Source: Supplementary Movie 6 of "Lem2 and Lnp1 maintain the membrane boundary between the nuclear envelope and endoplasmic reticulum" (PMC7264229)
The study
The authors delete or overexpress genes for membrane proteins and membrane-remodelling factors in Schizosaccharomyces pombe, and examine growth, membrane shape and the nuclear barrier. Fission yeast has a closed mitosis: the nuclear envelope stays in place while the nucleus divides.

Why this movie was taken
Cmp7 is a protein related to the ESCRT-III membrane-sealing machinery. Here its gene is deleted (cmp7Δ) and living, growing cells are filmed. Green is GFP-GST-NLS, a reporter protein carrying a nuclear localization signal. Magenta is two markers in one colour: Ish1-mCherry (nuclear envelope) and Atb2-mCherry (used to show the mitotic spindle). Single panel; each frame is a maximum-intensity projection of optical sections 1 µm apart, denoised and deconvolved. One frame every 5 min; the printed clock (read as h:min:s) runs from 00:00:00 to 05:20:00. Scale bar 10 µm.

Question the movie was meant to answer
Where is the green nuclear reporter in cells lacking Cmp7 through the cell cycle, and does its distribution change at any stage?

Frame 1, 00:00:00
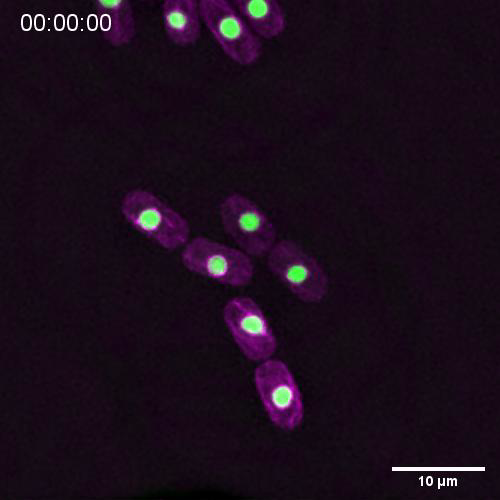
These fission yeast cells are in interphase and hold the GFP-GST-NLS reporter inside closed nuclei, even without Cmp7. Importins carry the reporter in through nuclear pores, and its bulk (GST also dimerizes) slows its escape, so its distribution reports the balance between import and leakage. A hole in the envelope would let it spill into the cytoplasm faster than import could return it.

From other work, the envelope is most at risk around mitosis, when spindle pole bodies are inserted into it and later removed, and when the elongated nucleus is severed into two. Cmp7, working with the inner-membrane protein Lem2, recruits ESCRT-III to seal such openings. The movie tests whether its loss lets the barrier fail, and at which stage.

Every visible nucleus is compact and filled with reporter, with no obvious cytoplasmic signal, so import is working and no large breach is open. Ish1 rims the nuclei, while Atb2 forms faint cytoplasmic filaments along the cell axis, an interphase microtubule array; no cell has a spindle. The central cells are only about 8 µm long and several lie end to end, so they are probably recently divided sisters early in their growth. The marker signal is weaker in two cells, perhaps reflecting different expression.

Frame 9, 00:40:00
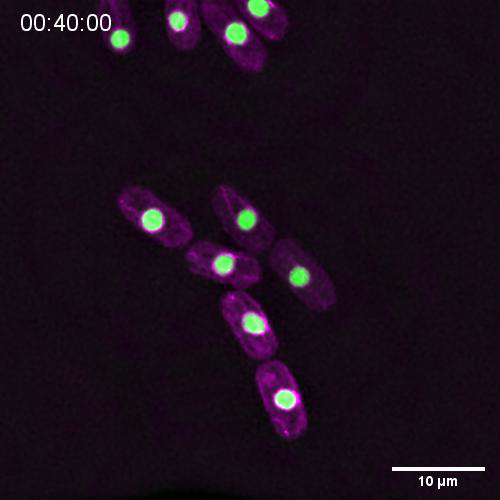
The six central cells are growing through interphase with the nuclear barrier intact. They have lengthened by roughly 1 µm in 40 min, while each nucleus stays compact, near mid-cell and filled with reporter. Atb2 still marks long cytoplasmic bundles; in other work, such bundles direct growth to the tips and push the nucleus toward the centre. One nucleus becomes broad and angular, then rounds up again without evident leakage, so modest deformation, perhaps from microtubule forces, does not open its envelope.

One cell at the edge of the view is ahead in the cycle and divides its nucleus. At 00:30 a bright Atb2 bar, the spindle, lies across a nucleus still about 5 µm from the visible tip. By 00:35 that spindle stretches back from a compact daughter nucleus about 2.5 µm from the tip, so anaphase elongation has pushed the daughter outward; by 00:40 the spindle has gone and the nucleus sits about 1.7 µm from the tip. Its sister is out of view. The visible daughter is filled with reporter at 00:35 and 00:40, so this division causes no lasting loss on this side, although a leak of a minute or two between frames could be missed.

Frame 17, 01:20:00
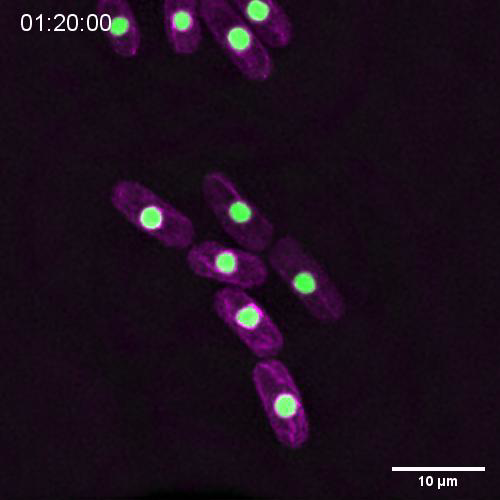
The six central cells are still in interphase and still growing, though not at one pace, while their nuclei stay filled with reporter. Five lengthen by about 0.7–1.6 µm, to roughly 10–11 µm; the sixth, whose nucleus deforms most, gains only a few tenths of a micrometre and remains the shortest at about 9.3 µm. In other work, fission yeast enters mitosis at a threshold size, so the slow cell is likely to divide later. In the pair with weaker marker signal, the outer tips advance while the abutting ends barely move. This fits newly divided sisters growing from their old ends, as known for early fission yeast growth. Their nuclei shift the same way, staying near mid-cell, probably recentred by the Atb2-marked bundles pushing against the tips.

The deformable nucleus is elongated again at 01:05 and rounder by 01:15, with no spindle and no evident leak, so this is probably mechanical distortion rather than mitosis.

In the edge cell, the daughter nucleus retreats from about 1.6 to 3 µm from the visible tip, recentring after its anaphase now that the spindle no longer holds it outward. It remains filled, so this visible daughter has come through division with its barrier working, though the five-minute interval could hide a brief leak.

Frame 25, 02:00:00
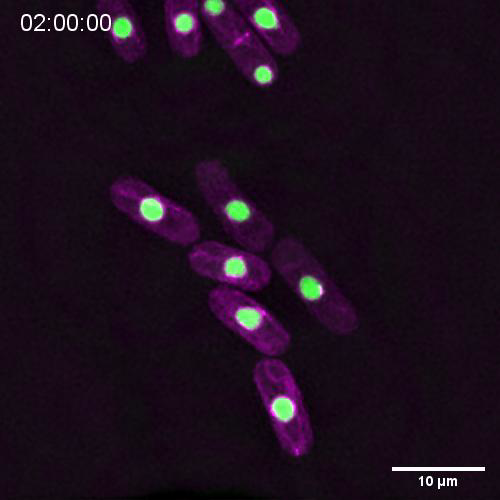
The first division with both daughters in view finishes without clear loss of the nuclear barrier. A different cell at the edge of the view enters mitosis: a bright focus appears on its nuclear rim at 01:40, becoming a short bar across the nucleus at 01:45, probably Atb2 in a new spindle. At 01:50 the nucleus is a filled dumbbell nearly 6 µm long. By 01:55 a long spindle has driven the daughter nuclei about 9 µm apart, and by 02:00 it has disassembled, leaving Atb2 at mid-cell, probably the post-anaphase array nucleated around the division site. The smaller daughters still concentrate the reporter, with no evident cytoplasmic haze. The half nearer the image edge is paler already in the dumbbell and slightly fainter than its sister at 01:55–02:00. It is partly cut off, and modest sister inequality also occurs in the study's wild-type movie, so this alone does not show a leak, though one lasting minutes could have been missed.

The six central cells now range from about 9.5 µm in the slow-growing cell to about 13 µm, their nuclei still filled. The longest, in the weakly marked pair, gains a bright focus on its nuclear rim at 02:00, resembling the dividing cell just before its spindle formed, so it may be entering mitosis.

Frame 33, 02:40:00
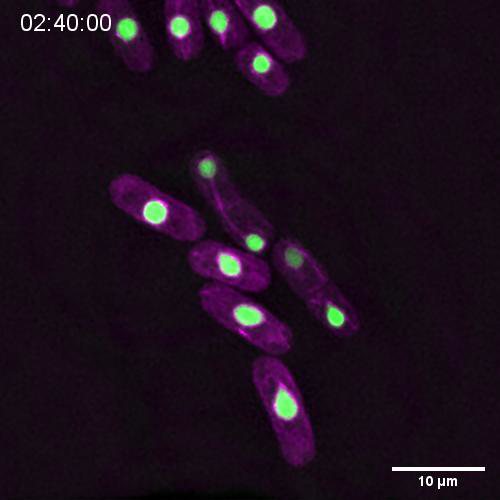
The nuclear barrier now fails during division, and daughters are affected unequally. In the weakly marked pair, the cell with the rim focus at 02:00 forms a spindle by 02:05, and its nucleus is a dumbbell at 02:10. At 02:15 the daughters are about 9.5 µm apart on the spindle and one is already dimmer. By 02:25 that daughter has lost about 40% more of its signal while its sister has gained about 30%, so their sum stays nearly constant. A faint cytoplasmic haze at 02:15–02:25 fades by about 02:35. Reporter is therefore leaving one nucleus and probably being imported by its intact sister through the shared cytoplasm. The leaky daughter stays dim through 02:40, but the fading haze means its hole need not still be open; its sister may simply hold most of the supply.

The other cell of the pair fails slightly later. At 02:35 its daughters are equal and together hold all the reporter; by 02:40, on a long, bowed spindle, one has lost about a quarter, again with faint haze. In other work, the envelope normally opens locally in the bridge late in anaphase [PMC11148042], so without Cmp7 a bridge stump, or a spindle pole body site, probably goes unsealed. The earlier edge-cell daughters have separated with filled nuclei, so leakage varies. Interphase nuclei also remain filled, even one drawn into a teardrop.

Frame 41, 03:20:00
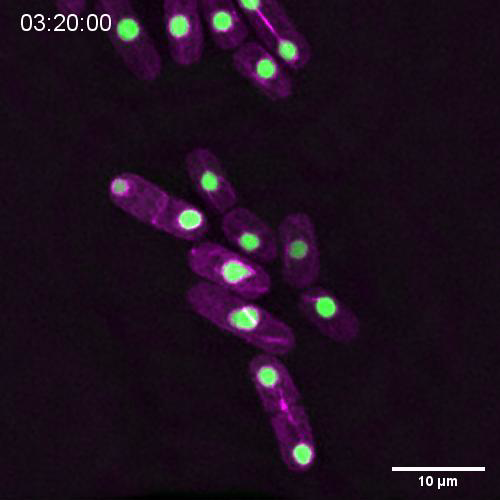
Barrier failure recurs, this time in a daughter nucleus that was already unusually small. In the upper-left central cell, Atb2 marks a spindle at 02:55 that spans a stretched, filled nucleus at 03:05. At 03:10 the nucleus is dividing unequally: the half heading for the outer tip has only about half the projected area of the other, yet both are filled. The small daughter is still bright at 03:15; by 03:20 it has lost at least 40% of its reporter while its sister stays filled, and the cytoplasm shows a clear haze. The size difference therefore precedes the leak and comes from unequal nuclear division, not from deflation. Ish1 still rims the dim nucleus, so the envelope is probably punctured rather than dismantled.

Recovery also varies. In the weakly marked pair, the daughter that dimmed by 02:40 refills almost to its neighbours' level by 03:20, so import outpaces any remaining leak. The first dim nucleus brightens only slowly, over an hour after anaphase. Its cell has now separated from its sister, so its lower reporter supply, not only continuing leakage, may explain this.

The lowest cell divides at 02:55–03:05 with both daughters still largely filled. At 03:20 an edge cell is in anaphase and another central cell has a spindle in a filled nucleus, placing failure late in division.

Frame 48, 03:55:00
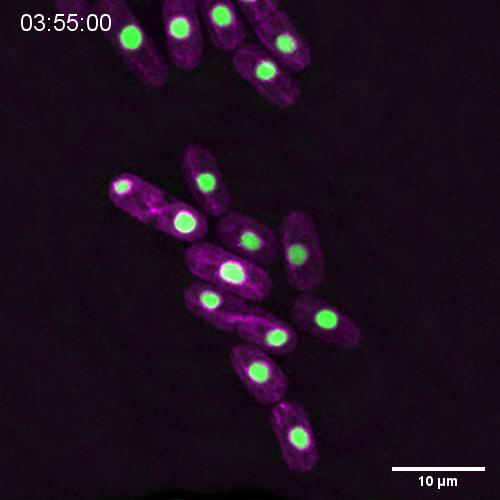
The nuclear barrier fails again late in division, but this time both daughters recover within one frame. At 03:25 the nucleus with the spindle is stretched but still filled. By 03:30 its daughters sit about 6 µm apart on an intact spindle; together they hold roughly a fifth less reporter, one more depleted than the other. The opening therefore appears between nuclear elongation and daughter separation, though the frames cannot tell a spindle-pole site from the bridge. By 03:35, with the long spindle gone, both are bright again and their summed signal is restored, so import has recaptured what escaped. The hole probably closed or shrank by a Cmp7-independent route; in the related S. japonicus, Alx1 and Vid27 can act without Cmp7 [PMC12889549]. The more depleted daughter turns slightly paler again at 03:45 and is largely filled at 03:55, which may be a small reopening.

The very small nucleus is dimmest at about 03:25–03:30, then refills between 03:35 and 03:55 while remaining small, so regaining its barrier has not restored its size. The first dim nucleus is still only partly filled, yet its cell keeps growing. The edge and lowest cells' visible daughters remain filled. The last undivided central cell's teardrop nucleus rounds up without leaking, again separating deformation from rupture.

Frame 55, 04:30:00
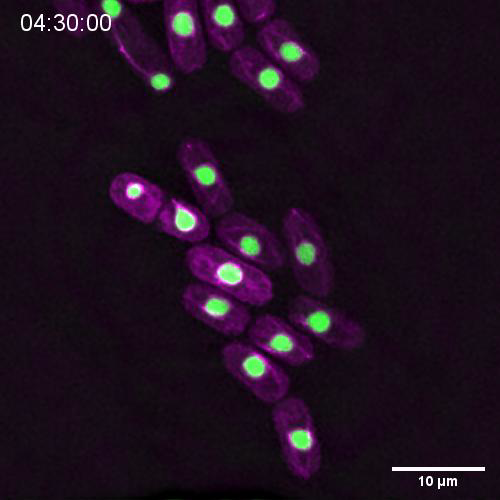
The newest division separates its nuclei without visible leakage, so losing Cmp7 makes barrier failure likely but not inevitable. In the large edge cell, an Atb2 bar, probably a spindle, crosses the filled nucleus at 04:20. Its daughters are about 5 µm apart at 04:25 and 9.6 µm at 04:30, close to the tips, joined by a bowed spindle. Both still concentrate the reporter, although some earlier daughters dimmed at about this stage or slightly later.

The pair that leaked and recovered has lost its mid-cell Atb2 array and appears to have completed septation; their nuclei have enlarged and stay filled. The very small nucleus moves about 1.4 µm inward from the tip, keeping its reporter but not enlarging. Its bright Ish1 rim may reflect surplus envelope around a reduced volume. Its larger sister is drawn into a point by 04:25 without leaking, probably by microtubule forces.

The first dim nucleus remains fainter than its neighbours, while its cell lengthens by about 1 µm.

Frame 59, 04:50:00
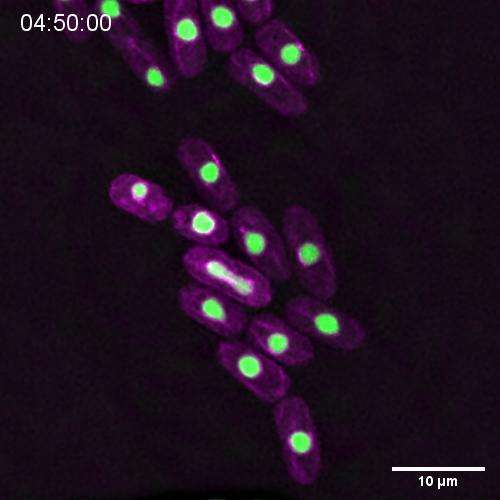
The last undivided central cell now enters mitosis, with its barrier holding through nuclear elongation. A short Atb2 bar, probably the spindle, crosses its round, filled nucleus at 04:40 and persists at 04:45. By 04:50 the spindle has drawn the nucleus into a dumbbell about 6 µm long, aligned with the cell. One lobe is paler than the other, but the nucleus as a whole holds as much reporter as before and the cytoplasm shows no haze, so the reporter is spread through a longer, thinner nucleus rather than lost. Earlier failures appeared at the next stage.

The large edge cell's division still shows no clear loss. Its spindle has gone by 04:35, Atb2 gathers mid-cell, and both visible daughters stay filled while one retreats about 1 µm from its tip.

The sisters with unequal nuclei swing apart around 04:40, probably as their septum is cleaved. The larger nucleus loses its point while staying filled; the smaller retains reporter but hardly enlarges, although it lies in the longer of the two cells. Fission yeast nuclei normally scale with cell volume and correct a low ratio quickly [PMC6899009], so restored import has not been enough to restore its size.

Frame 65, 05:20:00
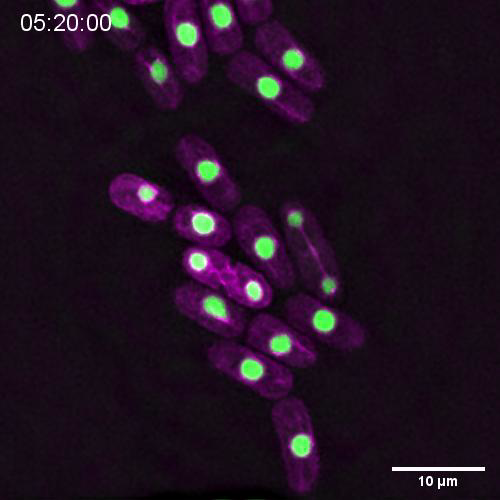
The final division reproduces the late-mitotic failure. The first leaky daughter, now a full-length cell, gains a rim focus at 05:05 and a spindle at 05:10. Its stretched nucleus still holds all its reporter at 05:15; by 05:20 both daughters, about 8 µm apart on an intact spindle, are dim, together about a fifth lower, amid a cytoplasmic haze. The barrier probably opened around nuclear separation, although this nucleus was already somewhat fainter. The movie ends before any recovery could show.

The last central cell instead separates its daughters by 04:55 without loss. Its spindle is gone by 05:00, Atb2 gathers mid-cell, and a constriction forms there by 05:20, probably septation.

The barrier can also fail outside anaphase. The larger of the unequal sisters, about 100 min after its own anaphase and with no spindle, fills its cytoplasm with reporter haze at 04:55; the haze fades at 05:00 and is nearly gone by 05:05 while the nucleus stays bright, a brief interphase rupture that closes. In the edge cell, one daughter that came through anaphase filled becomes irregular and 15–20% dimmer at 05:00, about half an hour after separation, and stays dim to 05:20. The other unequal sister's nucleus remains small, enlarging only slowly. Losing Cmp7 leaves import working but makes sealing unreliable, chiefly late in mitosis.

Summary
In fission yeast the nuclear envelope stays in place through division, so the amount of GFP-GST-NLS in the nucleus reports import against leakage. Without Cmp7, interphase nuclei held the reporter and the central cells grew from about 8 to 9.5–13 µm (00:00–02:00), tolerating passing nuclear deformation.

The barrier then became unreliable around late mitosis. In one cell, one daughter dimmed from 02:15 to 02:25 while its sister brightened, so the escaped reporter was probably recaptured; one daughter of its weakly marked partner leaked by 02:40. In the upper-left cell, an unusually small daughter dimmed at 03:20. Another cell's two daughters lost about a fifth of their reporter at 03:30 and regained it by 03:35. The first leaky daughter slowly refilled, grew, entered mitosis and leaked again at 05:20. Other divisions showed no clear loss at separation (00:35, 01:55, 02:55–03:05, 04:25–04:30, 04:55).

Import evidently continued, and recovery suggests that holes eventually close or shrink. Probably Cmp7 normally helps ESCRT-III seal openings at the spindle pole body or the severed bridge, but neither the machinery nor the holes are seen here.

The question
The movie answers it largely. The reporter is nuclear through nearly all of interphase (00:00, 01:20) and stays inside nuclei with early spindles and stretched nuclei (03:20–03:25, 04:50, 05:15). In five of the nine divisions with both daughters in view it falls in one or both as they separate or soon after, with cytoplasmic haze: 02:15, 02:40, 03:20, 03:30 and 05:20. Refilling takes from five minutes to more than two hours. The loss is partial and not universal, and not strictly mitotic: one interphase nucleus leaks briefly at 04:55, and one daughter dims at 05:00, half an hour after anaphase. In the study's wild-type movie, five divisions kept all their measurable reporter, which supports a role for Cmp7, though few cells are compared. Many nuclei are at the display maximum, so small losses are hidden; five-minute intervals could miss brief leaks, and projections cannot locate the hole.

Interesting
First, the upper-left nucleus divides unequally at 03:10, before any leak: one daughter has about half the projected area of the other and ends in the longer cell. It refills by 03:55 but widens only from about 1.5 to 1.6 µm by 05:20, although fission yeast normally corrects a low nucleus-to-cell ratio quickly [PMC6899009]. The size difference is clear, the cause uncertain. DNA amount alone does not set this ratio [PMC9410708], so a shortage of nuclear proteins is one candidate. Labelled histones or centromeres, with volume measurements, would test this.

Second, sisters often leak unequally. The first dim nucleus rose steadily from 02:25 to 05:10, nearly threefold, without cytoplasmic haze, yet stayed fainter than its sister. That favours a small inherited reporter supply, slowly replaced, over a persistent hole, but does not exclude one. I am confident of the asymmetry, less of the cause. Total reporter per cell, photobleaching recovery and an old-versus-new spindle-pole marker could separate these.

Third, the upper-left pair's larger sister, whose nucleus was drawn to a point at 04:25–04:30, leaks into its cytoplasm at 04:55 and recovers within ten minutes. The leak is clear; that microtubule forces reopened a weak site is a guess, since the point had relaxed by then. Faster imaging with and without microtubule depolymerization would test it.

